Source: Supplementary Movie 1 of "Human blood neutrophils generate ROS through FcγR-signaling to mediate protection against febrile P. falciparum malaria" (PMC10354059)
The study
The authors mix blood leukocytes from malaria-naïve Danish donors with freshly isolated Plasmodium falciparum merozoites (strain NF54) coated with plasma antibodies, measure ROS inside and outside the cells, and test which receptors and enzymes are involved and how the responses relate to clinical malaria in Ghanaian and Indian cohorts.

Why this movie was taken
To view single cells live, alongside flow cytometry. Purified human neutrophils (per the methods and movie legend; the results text says peripheral blood leukocytes) are on poly-lysine-coated dishes with merozoites opsonized with immune plasma. Red: ethidium bromide, staining the merozoites. Green: DCF, from the cell-permeable, broadly reacting redox-sensitive probe DCFH2-DA, used to report intracellular ROS. The grey background looks like transmitted light (not stated). Single panel, confocal, 40x water objective, one image every 4 s for 4 min, played 20 times faster. Scale bar 10 µm.

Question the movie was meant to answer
What relationship, if any, is there between merozoite uptake and the DCF signal in individual neutrophils over time?

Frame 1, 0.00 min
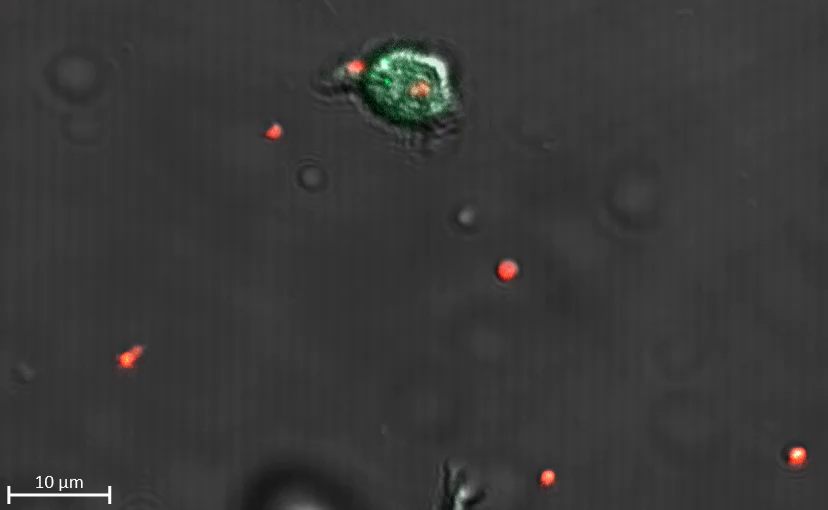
A human neutrophil is meeting *Plasmodium falciparum* merozoites, the 1–2 µm parasite stage that invades red cells. Antibodies from immune plasma coat these parasites. In neutrophils generally, Fcγ receptors bind such antibodies and drive actin-rich membrane around the target, sealing it into a phagosome. The same signalling assembles NADPH oxidase, which passes electrons from cytosolic NADPH to oxygen, making superoxide inside the phagosome or outside the cell. Superoxide yields hydrogen peroxide, which myeloperoxidase uses to make stronger oxidants. DCF reports this oxidation only broadly, and because it accumulates, its brightness reflects past as well as current activity. The experiment asks whether that signal follows uptake in single cells.

The neutrophil is already engaged: one ethidium-stained merozoite overlaps its body and is probably internalized, although one view cannot exclude a parasite lying above or below. A second sits at the cell margin beside a thin, ruffled protrusion, apparently captured but not enclosed. DCF already fills much of the cell, with a few brighter spots, so this is not an unstimulated baseline; earlier uptake, adhesion to poly-lysine or probe oxidation by light could each contribute. Several merozoites remain free, without detectable DCF, and part of what may be another cell enters the field's lower edge.

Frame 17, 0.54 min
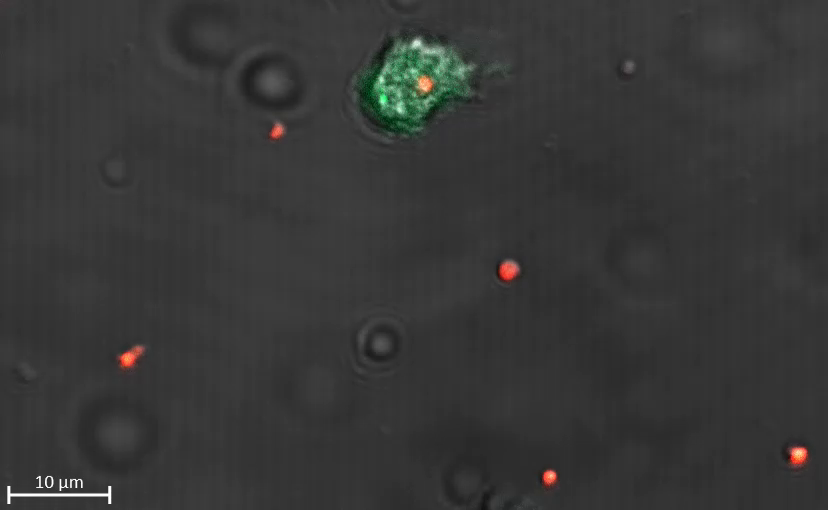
The neutrophil is remodelling its actin cortex while holding its first merozoite, and its DCF climbs gently rather than in a burst. The ruffled protrusion beside the margin parasite is already gone in the first new image, at 0.14 min; the cell then spreads with a ragged edge and, by 0.54 min, extends a thin process from the opposite side. This could be a new exploratory front or a trailing tail, since the cell body has moved only about 1–2 µm.

The margin merozoite vanishes along with that protrusion. Uptake is possible, but no second ethidium spot appears inside, so detachment or a move out of focus fits equally well. The opening image is held still, so the true speed of this step is uncertain. The remaining merozoite stays with the cell as it changes shape, supporting internalization or firm attachment.

DCF in the cell body rises by roughly 15% even as the outline grows by about a fifth, so dye is not simply being concentrated by rounding; oxidation is probably continuing. A compact bright spot forms about 4 µm from the parasite, with no rim around it. Oxidized probe can diffuse, so this does not exclude oxidase activity in the phagosome.

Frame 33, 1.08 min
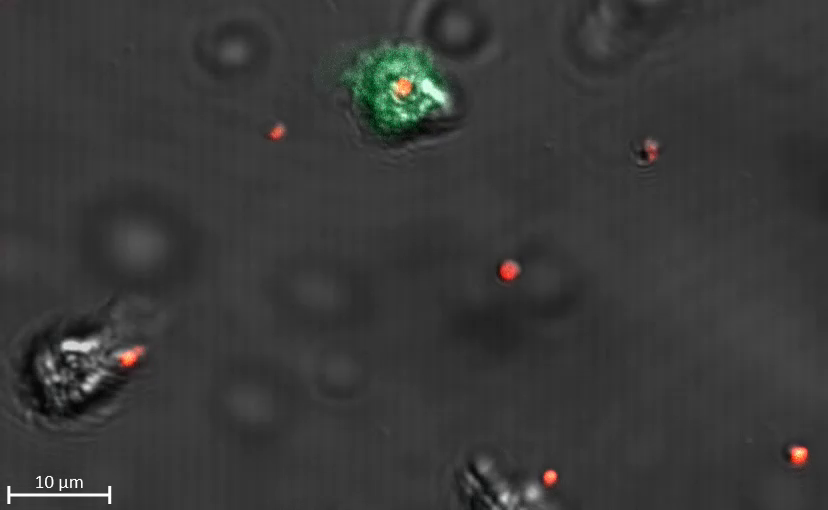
The first neutrophil reverses its protrusion while keeping its merozoite. The thin process withdraws by 0.81 min as a bulky lobe grows from the opposite side, several micrometres within seconds, then pulls back by 1.08 min. This suggests competing actin fronts; the body hardly travels, and the lobe points toward a free parasite without reaching it. The merozoite stays central throughout, strengthening the case for uptake. DCF stays cell-wide and keeps rising slowly, by roughly 15% in the cell body, with a dip in its brightest regions while the cell compacts around 0.9 min. The compact bright spot fades. The pale arc is probably dense nucleus or another refractile structure rather than oxidation, since a DCF-dark cell shows a similar band.

That second cell, probably a neutrophil, appears by 0.98 min and meets a stationary merozoite cluster at its margin by 1.08 min. Such abrupt arrival suggests settling or drift more than chemotaxis. It lacks visible DCF, which could mean that signal follows engagement, but also that the cell has only just reached the focal plane or is poorly loaded. The cell at the lower edge does not settle the matter: it looks dark now, when blurred, but showed faint DCF at 0.14–0.20 min, when its base was in focus.

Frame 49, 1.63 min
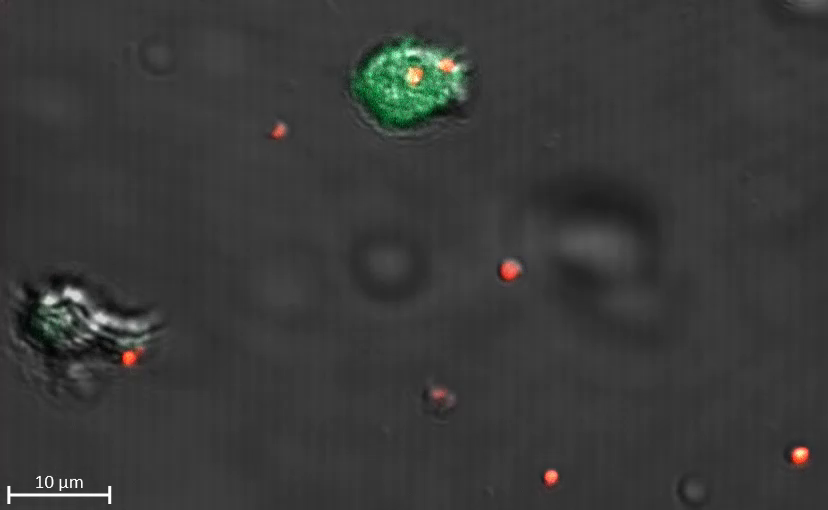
The second neutrophil begins to show DCF while its merozoite cluster is still at the margin. Faint signal appears in the cell body between 1.15 and 1.22 min, then stays nearly level to about 1.5 min, so this cell was loaded with probe. Binding of antibody-coated parasites probably clusters Fcγ receptors, which can activate NADPH oxidase before a phagosome seals. However, a jump followed by a plateau is also what a cell settling into the focal plane would give, and adhesion or light-driven oxidation could contribute. Signal here does not wait for completed uptake. Meanwhile the cell throws out ruffles on two sides, then draws into a long arm beside the cluster by 1.63 min, without visibly enclosing or moving it.

The first neutrophil shows a second ethidium spot, faint at its edge from about 1.29 min and distinct by 1.36 min, which separates from the first as the cell changes shape. It may be the lost margin merozoite returning to focus, or a new capture from above; no entry is seen. DCF rises by about a quarter over this interval while the cell's outline keeps nearly the same area, so rounding does not explain it and oxidation is probably continuing. The rise is gradual and began earlier, with no sustained step as the second parasite appears.

The lower cell leaves view, and its neighbouring merozoite remains behind, so proximity alone did not secure capture.

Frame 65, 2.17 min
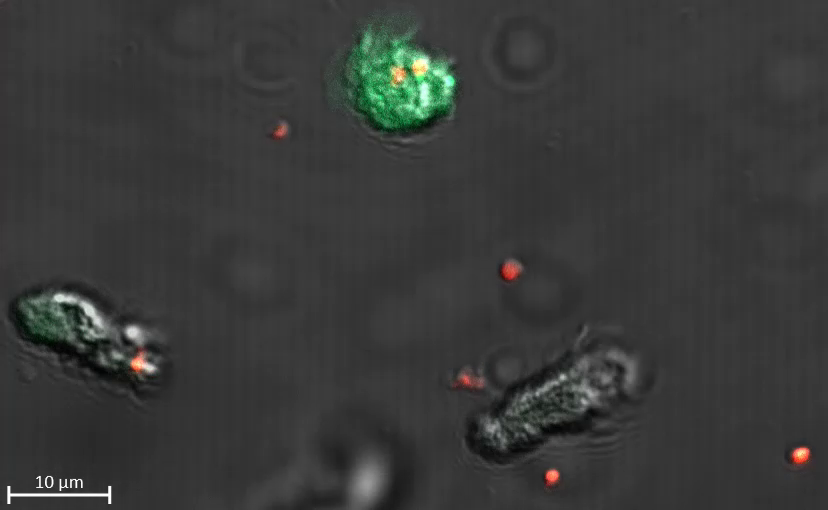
The second neutrophil now appears to be taking in its merozoite cluster. Its arm lies alongside the parasites until 1.90 min, then cytoplasm gathers around them, and by 2.17 min they sit within the narrowed front and have shifted slightly with it. This fits an Fcγ-receptor-driven phagocytic cup, although overlap cannot prove that it has sealed. DCF remains weak but rises by about half between 1.90 and 2.17 min, as the front closes in. Oxidation triggered by engagement is possible, but the gain is clearest in the opposite end of the cell and narrowing also thickens it, so no burst at the parasites is shown.

In the first neutrophil, two ethidium spots converge near 1.80 min and separate again inside the moving cell, supporting two internalized parasites. Its DCF continues its gradual climb, and a compact bright spot lies about 1–2 µm from the parasites in most images from 1.70 min. That spot could be oxidation near a phagosome or dye held in another organelle; it does not encircle either parasite. A DCF-filled veil spreads by 2.17 min.

A third, elongated cell drifts in too fast for crawling. Beside free merozoites but without evident capture, it shows barely any DCF, consistent with engagement driving the signal, though probe loading is unknown and it has only just come into focus.

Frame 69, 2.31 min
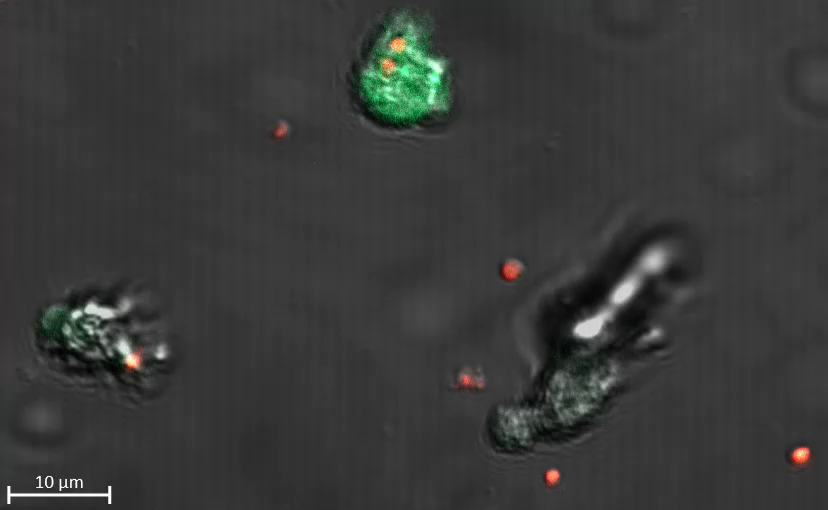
The second neutrophil is shortening toward its merozoite cluster: its DCF-bearing rear advances about 2 µm in several seconds while the parasites stay almost fixed at the ruffled opposite end. Rear actomyosin contraction probably drives this, with the front anchored or moulding around its targets. DCF remains weak and confined mostly to the rear, and the cluster is still peripheral, so uptake may be less complete than I suggested.

In the first neutrophil, both merozoites shift together toward the protruding veil as the cell narrows, further supporting internalization. Its DCF stays strong, with the parasites lying toward the dimmer front. Narrowing could thicken the cell and concentrate dye, so no new oxidative burst is evident.

The third cell now holds its place and pinches into two lobes, suggesting adhesion and active cortical contraction. It captures none of the nearby merozoites and its DCF stays barely detectable. An out-of-focus refractile body sweeping over it makes small brightness changes there unreliable.

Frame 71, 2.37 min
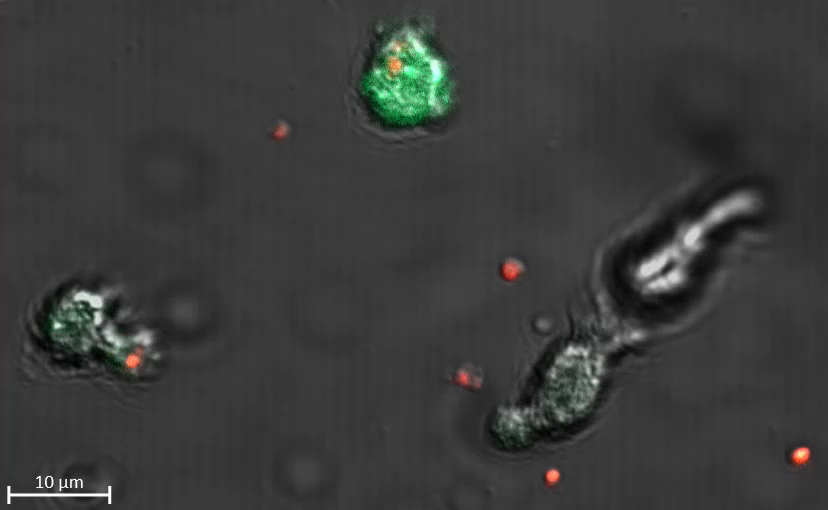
The second neutrophil is moving cytoplasm toward its merozoite cluster. Its rear rounds up and the body bends into a hook, while DCF, until now mostly in the rear, reaches along one side to the still-stationary parasites. This fits actin-driven cytoplasm closing around an anchored target and makes uptake more likely again, though sealing cannot be seen. The local DCF gain probably reflects oxidized dye arriving with the cytoplasm, since the cell as a whole is not clearly brighter.

The first neutrophil pulls in its veil and becomes more compact, keeping both merozoites inside its outline; one dims, probably by leaving focus. DCF now extends further around them, but compaction could produce this without new oxidation.

The refractile body, possibly another cell above focus, drifts several micrometres off the third cell. With that overlap largely gone, the third cell remains two-lobed, with only faint DCF and no captured merozoite, so its weak signal was not simply masked.

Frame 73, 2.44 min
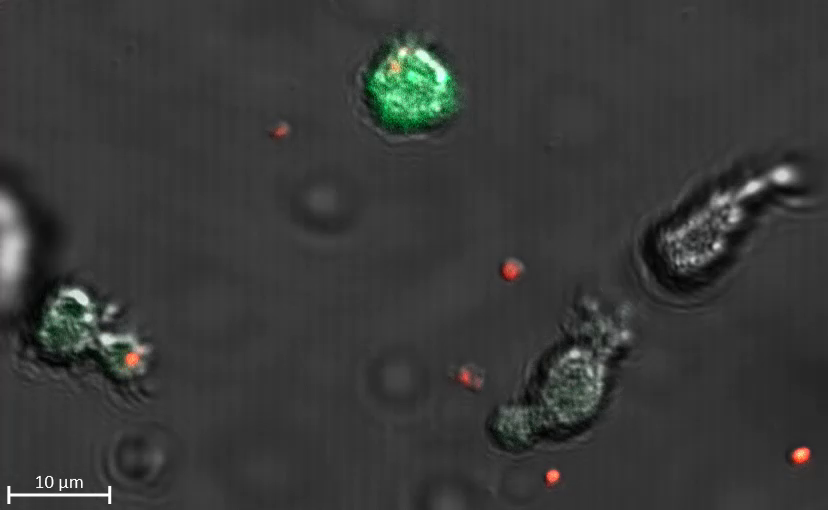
The second neutrophil is concentrating cytoplasm around its merozoite cluster. Within one imaging step its hooked body resolves into a rounded rear and a smaller lobe joined by a narrow neck, with the parasites inside the lobe's outline and DCF around them. This strengthens the case for engulfment, although a sealed phagosome still cannot be distinguished from a deep cup. Cortical contraction probably makes the neck; the local DCF still looks like redistributed dye rather than a new burst.

The first neutrophil rounds up further, keeping its merozoites near one margin while strong DCF fills the body, again without a parasite-centred rim.

The refractile body proves to be a fourth cell: as it nears focus it shows granular cytoplasm and a tail, probably a neutrophil. It moves about 5 µm in one step, too fast for crawling. It carries no merozoite and shows no DCF, though it may still lie outside the confocal plane. Its departure exposes ruffles on the third cell, which is therefore active, yet remains parasite-free with only faint DCF.

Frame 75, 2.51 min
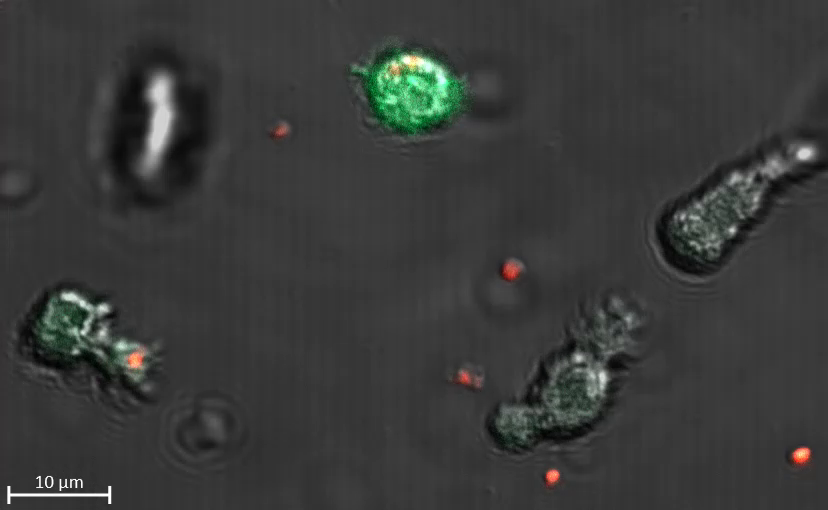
The fourth cell now shows faint DCF throughout its granular body as it comes into focus, so I should correct my last note: its apparent lack of signal was probably a focus effect. It carries no visible merozoite, and neither does the similarly faint third cell, so low DCF here probably reflects probe loading, background oxidation or priming by adhesion rather than uptake. The second neutrophil's weak signal is therefore less convincing as a response to its parasites.

That neutrophil stretches its neck as its rear rounds slightly away from the almost fixed merozoite cluster. The front lobe loses its smooth outline and becomes ragged, which suggests dynamic actin and makes a completed phagosome less certain.

The first neutrophil puts out a short process and still holds both merozoites together near one margin; the dimmed one is bright again, consistent with return to focus. Its DCF remains far stronger than in any other cell, matching its apparent parasite load, but shows no clear new burst.

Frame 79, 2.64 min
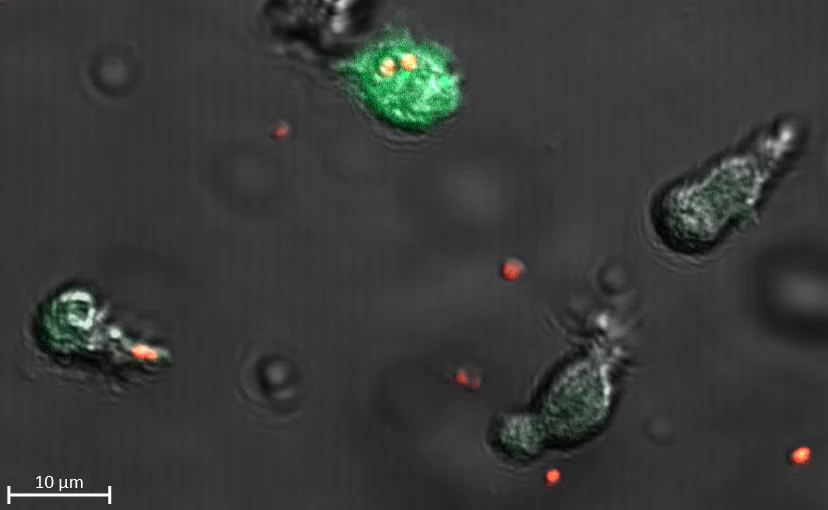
The first neutrophil respreads around two parasites that are almost certainly internalized. Its thin process lengthens slightly, then broadens into a lobe by 2.64 min. Both merozoites resolve as separate bright spots and stay within the cell as it reshapes. DCF becomes strong and more even out to the edge. As the cell is flattening rather than rounding, this is less easily explained by compaction and may reflect continued oxidation, although a focus shift could contribute. No DCF rim surrounds either parasite.

The second neutrophil's front lobe tapers into a thin process, and its cluster becomes elongated along it, probably as two or more parasites align. That suggests firm mechanical coupling, but not a sealed phagosome. DCF stays mainly in the rounded rear, so the earlier local gain was probably shifting cytoplasm.

The third cell partly withdraws its ruffles and the fourth shortens its tail; both stay faint and parasite-free. A drifting refractile cell comes to overlap or touch the first neutrophil's edge; out of focus, its lack of DCF is uninformative.

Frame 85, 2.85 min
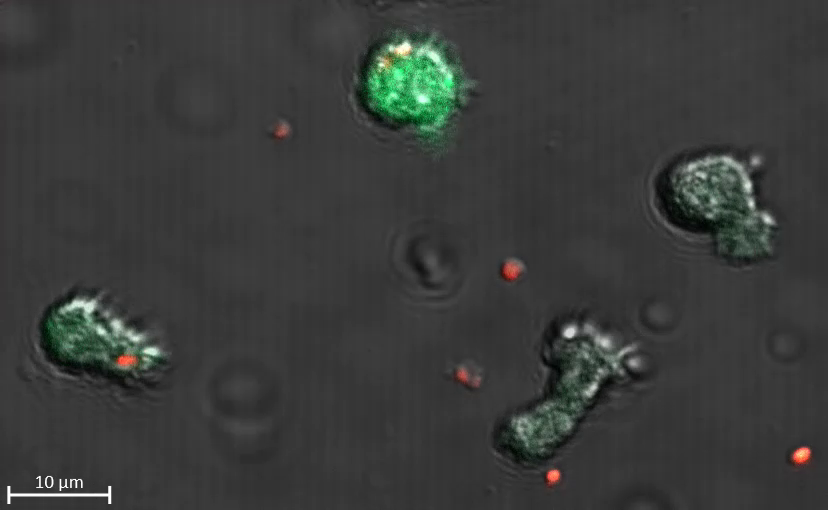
The second neutrophil is drawing its merozoite cluster inward, the best evidence so far that it has engulfed it. The thin process shortens and thickens, and by 2.85 min the parasites have moved about 2 µm toward the body and lie within one continuous cell outline. Actomyosin contraction and retrograde cortical flow could carry a phagosome this way, but also a firmly bound deep cup. DCF now fills the cell more evenly and is about a quarter stronger.

That gain cannot be credited to uptake, because the two cells without visible parasites brighten by a similar fraction over the same seconds while remaining much dimmer than the first cell. Adhesion, oxidants from neighbours, light-driven oxidation of the probe or further settling into focus could raise DCF in all of them. Both are also vigorously mobile: the fourth retracts its tail while spreading a broad lamella from its flank, and the third pours granular cytoplasm into its ruffled end, away from a merozoite near its rear.

The first neutrophil rounds up and extends a faint veil opposite its two merozoites, which dim near the margin, probably by leaving focus. Its DCF stays strongest.

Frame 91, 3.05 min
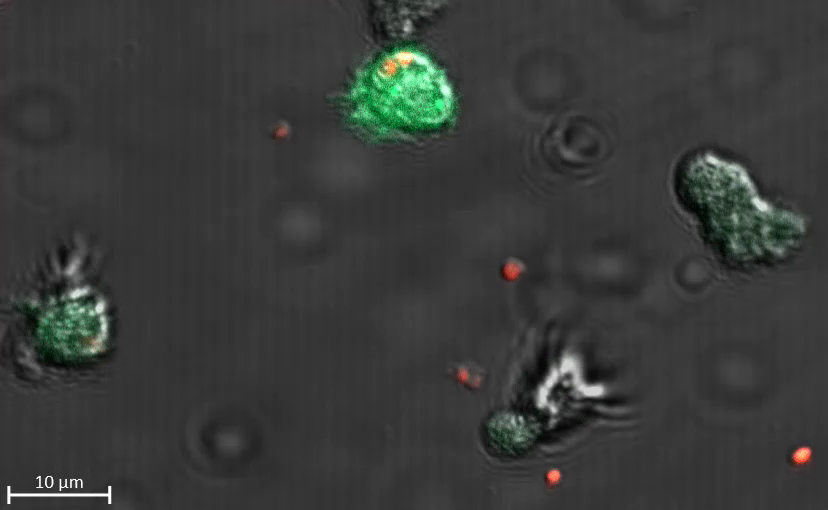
The second neutrophil has now very probably internalized its merozoite cluster: over about 10 s it pulls in its front and rounds up, carrying the parasites about 4 µm back within the cell outline. This fits cortical contraction hauling in a phagosome. In the last step the ethidium signal shrinks to a faint spot, most likely because the parasites leave the focal plane; digestion would be slower. DCF gains about 15%, but rounding thickens the cell, and the parasite-free fourth cell gains about as much while spreading. The rise therefore need not come from uptake.

The third cell gathers its ruffled front into refractile folds that leave focus, so their missing DCF means little; it still ignores the merozoite near its rear. The fourth fills its lamella with granular cytoplasm, its DCF faint but slowly increasing.

The first neutrophil swaps its veil for a ragged one on another flank, keeping both merozoites and the strongest DCF. A granular, apparently DCF-negative cell reaches its parasite-bearing edge, probably drifting in and partly out of focus.

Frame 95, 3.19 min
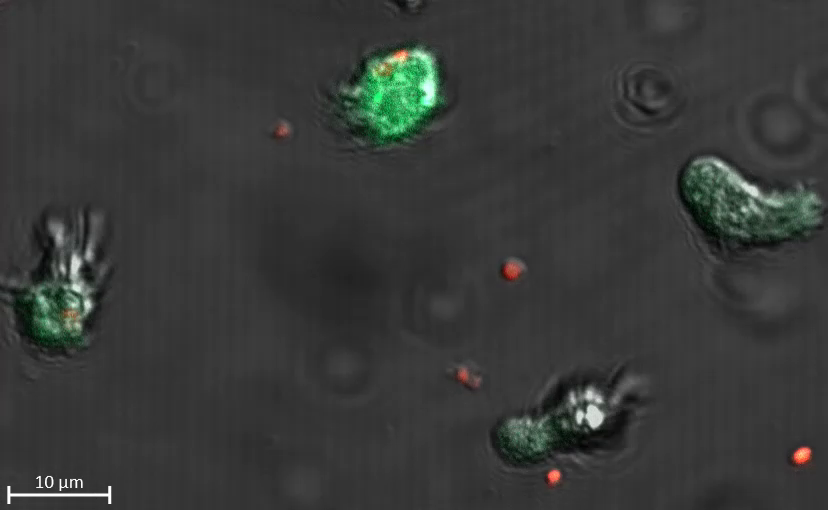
The second neutrophil is now carrying its merozoites as cargo, which further supports internalization. The faint ethidium signal lies deeper within the cell and strengthens by 3.19 min, having moved about 3 µm as the body shifted about 2 µm in the same direction. This confirms that its earlier dimming was a focus effect. The cell meanwhile raises tall, refractile folds, probably actin-driven ruffles above the focal plane, so protrusion continues after capture. DCF does not rise further, making the earlier gain on rounding at least partly a thickness effect.

The first neutrophil extends its ragged veil, then withdraws it and compacts around strong DCF, with both merozoites still at one margin. The granular cell beside it moves away, so that contact was transient.

The parasite-free fourth cell stretches into a curved, polarized shape and gains about a fifth in DCF, so cells can brighten without a visible parasite. The third gathers its folds while shifting slightly, still bypassing the adjacent merozoite; its DCF also recovers, mostly as its front returns toward focus. Both remain far below the first cell, which also started far brighter.

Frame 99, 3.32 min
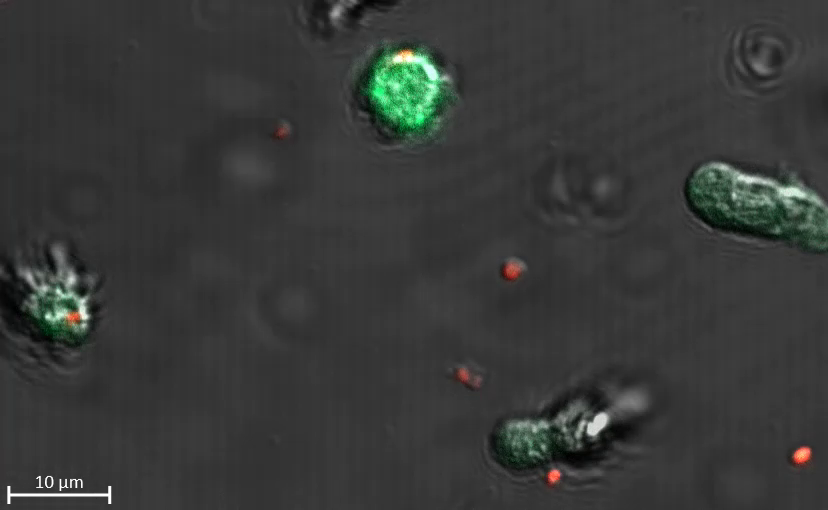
The first neutrophil has stopped protruding and contracted into a near-sphere. Over about 8 s it withdraws its ragged veil, probably as actomyosin cortical tension outweighs actin-driven spreading. Its two merozoites converge into one bright ethidium spot, still at the same margin, either moving together inside the cell or overlapping in this view. DCF remains strong, with compact bright spots away from the parasites, but rounding brings no clear further rise and no parasite-centred rim, so the cell mainly retains dye oxidized earlier.

The second neutrophil collapses its tall folds into shorter, ragged ruffles while its merozoite cargo stays within the body. The ethidium spot brightens, most likely by returning to focus. DCF dips by about a tenth; the pale patches among the ruffles are probably refractile membrane, not oxidation.

The parasite-free fourth cell straightens from a curve into a rod, and the third reshapes its ruffled end without taking the merozoite touching or nearly touching its side. The fourth cell's DCF has crept up to within about a fifth of the second's, although only the second carries parasites, while the two parasite-carrying cells differ several-fold. Visible parasite load alone therefore does not set signal strength; time since arrival, probe loading or priming may matter as much.

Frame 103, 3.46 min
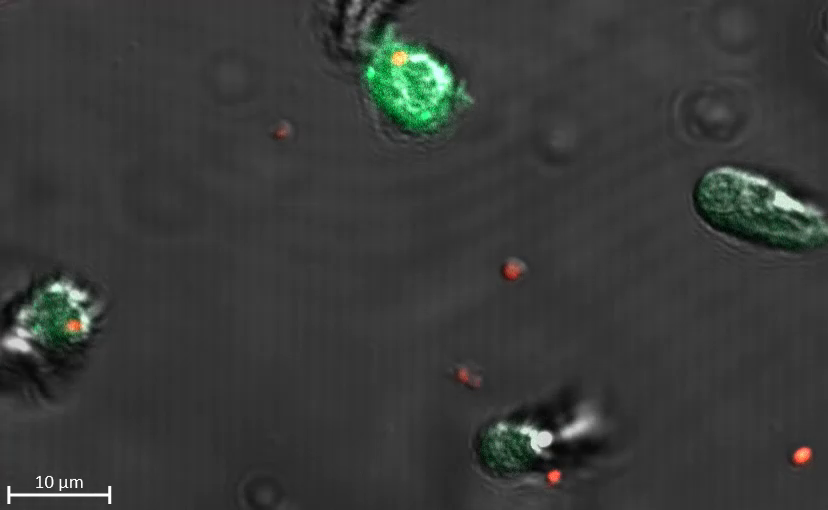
The first neutrophil ends its rounded pause and moves its parasites inward. A thin, DCF-filled process and smaller spikes reappear, and the body then lengthens. Its ethidium signal, lately an elongated patch at the margin, becomes one compact spot with DCF-filled cytoplasm on all sides. This fits phagosomes carried inward by cortical flow or motors, though the edge may simply have spread past them. DCF remains the strongest in view and brightens slightly at marginal spots, not around the parasites, so oxidation local to the phagosome is still not resolved. The process meets the DCF-negative cell, which has returned.

The second neutrophil shifts its refractile folds to another flank while its cargo stays put; its DCF does not rise.

The third cell pulls its folds several micrometres toward its body, which slides about 1–2 µm away from the adjacent merozoite, leaving it uncaptured. The fourth tapers at one end. Both keep faint DCF, so their contraction and reshaping again bring no strong signal.

